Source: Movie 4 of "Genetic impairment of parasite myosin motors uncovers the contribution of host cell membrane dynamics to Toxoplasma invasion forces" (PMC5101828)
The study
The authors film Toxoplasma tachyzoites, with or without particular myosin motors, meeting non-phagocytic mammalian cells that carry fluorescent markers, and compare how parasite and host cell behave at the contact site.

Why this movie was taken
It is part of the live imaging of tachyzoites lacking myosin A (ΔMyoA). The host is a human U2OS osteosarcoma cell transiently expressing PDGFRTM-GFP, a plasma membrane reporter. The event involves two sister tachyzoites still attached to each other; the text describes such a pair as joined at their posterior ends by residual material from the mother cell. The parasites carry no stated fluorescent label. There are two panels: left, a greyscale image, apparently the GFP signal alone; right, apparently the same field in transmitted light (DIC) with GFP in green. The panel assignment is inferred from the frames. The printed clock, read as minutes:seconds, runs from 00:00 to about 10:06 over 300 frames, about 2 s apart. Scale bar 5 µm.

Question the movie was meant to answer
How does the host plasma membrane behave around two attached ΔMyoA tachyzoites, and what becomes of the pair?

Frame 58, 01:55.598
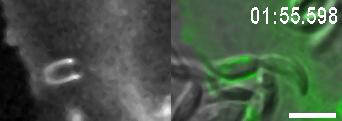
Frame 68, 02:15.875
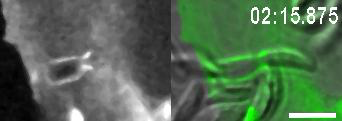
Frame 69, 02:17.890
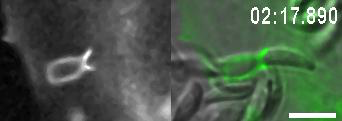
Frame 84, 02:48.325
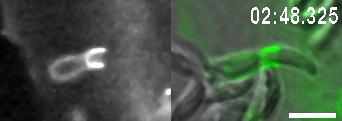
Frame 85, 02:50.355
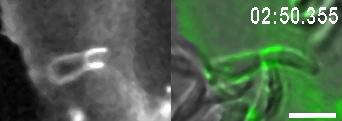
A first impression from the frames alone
One host membrane rim wraps both sisters in turn and covers the second one in reverse polarity. Seen: two PDGFRTM-GFP arms run back along the leader, narrow at the link by about 02:05, and are already flared onto the second sister by 02:15. They then climb to her free tip and join there by about 07:26. The rim shows no long stall at the tether. Established: motor-driven entry uses a junction assembled at the apical end. Inference: if the pair is joined posteriorly, the rim crosses from one parasite to the other and covers the second rear end first, so an apical junction on her cannot be leading it. A junction may still have started the leader's pocket, so the two sisters could be taken up by different mechanisms joined in one membrane structure.

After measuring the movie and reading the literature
Host membrane wraps joined parasites, second probably backwards
In one filmed pair of joined, motor-deficient Toxoplasma parasites, a host membrane sleeve that began around the first parasite ran without pausing across the link and covered the second from the linked end to the free end, probably tail to head.

What cannot be tested comes first: this is one pair (1 of 1), in one plane, with no junction, actin or polarity marker, and none of four other movies viewed shows an engulfed attached pair. Cause and mechanism are therefore inferred.

Toxoplasma normally enters head first through a ring-shaped junction made at its front end. Without myosin A it is slow, and the source paper shows that host membrane ruffles push it in.

The observation holds. Two membrane arms advance from the leader's free end at about 4 µm/min, pinch to 1.3 µm at the link near 02:10, cross at about 5 µm/min, and at once fork onto the second sister. The kymograph shows one unbroken edge. There is no stall at the link. The rim then slows from 3 to 1 µm/min, nearly stops between 05:02 and 06:23 while the lower arm moves back about 0.6 µm, and resumes before the arms meet at 07:10-07:26. These speeds are not corrected for the sister's swing. Focus hops occur, one during the approach to the link, but the fork itself forms in a run without large hops.

Is the sister covered backwards? Probably: the paper states that the pair is joined by posterior ends, and the leader's tapered end leads as the pair slides in. If so, a junction at her own apex cannot be leading the rim.

Two uptake mechanisms are not shown. In single parasites the response already has two parts, a dim pocket around the front and a bright sleeve over the part still outside: clear in Movies 2 and 8, not clear in Movies 1 and 10, and described in Fig. 3. Here the leader's covering is dim and the sleeve roughly 1.6 to 3.5 times brighter, with some display saturation. One junction on the leader and one sleeve that outruns her explains this most simply. Against it, the base of the bright arms drifts about 2.7 µm, uncorrected for pair motion, so a junction that moves onto the sister remains possible. Whether she enters at all is unknown; her outline is patchy at the end.

The nearest paper opened is the source itself. It reports the event, the posterior link and the sustained ruffle; no figure viewed shows the pair. What remains is the explicit order of covering, the kinetics, and a testable idea: that the ruffle can spread over a parasite with no leading junction of her own. A RON4 ring left at the link would support it; one travelling with the arms would refute it.

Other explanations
1. Two different mechanisms: leader through a junction, sister by separate engulfment. About 10%. For: brightness step near the link; slower rim on the sister. Against: one continuous edge, and two singletons show both parts on one parasite. Needs RON4 and F-actin.
2. The leader's junction ring passes onto the sister and travels on her. About 10%. For: tips pinch to 1.3 µm at the link and the base of the arms drifts about 2.7 µm. Against: a narrow link gives the pinch anyway; arms flare to 2.2-2.5 µm around her; the drift is not corrected for pair motion.
3. The sister's linked end is apical, so covering is ordinary. About 5%. For: no polarity marker. Against: posterior joining stated in the paper, shape and gliding.
4. Optical artefact: focus moves along a pre-existing fold. About 5%. For: hops, one of them at f61-63 during the approach to the link. Against: advance continues inside runs without large hops (f58-61, f63-67, f69-76, f78-84, f88-113).

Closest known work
Nearest opened: PMC5101828 (source). Same: this very pair, posterior link, sustained ruffle over both. New here: the order of covering made explicit, tip speeds, no stall at the link, later stall, brightness step, and the consequence for a junction on the second parasite.
PMC7340009 (opened, keyword passages): review describing host pseudopods around Toxoplasma and phagocytosis-like uptake; no joined pair or rear-first cover in those passages.
PMC5242020 (opened, keyword passages): motor-complex mutants, attachment and invasion; none of this in those passages.
PMC8096294 (not opened, opening only): Theileria invasion review; orientation-independent zippering is a lead from memory, unchecked.
PMC5477499, PMC6785269 (not opened): parasites connected inside the vacuole, not entry of a pair.
Nine searches of titles and abstracts found no other joined pair wrapped by one host rim; that is weak evidence of absence.

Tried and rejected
First arm tracker (skeleton end points) locked onto the base of the arms; its numbers were discarded and replaced by directional extreme-point tracking checked on overlays. The fixed-axis kymograph loses the lower arm after about f80, so only its upper side is used. A travelling constriction was not used to locate a junction because the narrow link confounds it. Not measured: rim speed in single parasites, motion of the link itself, sealing or entry of the second sister.

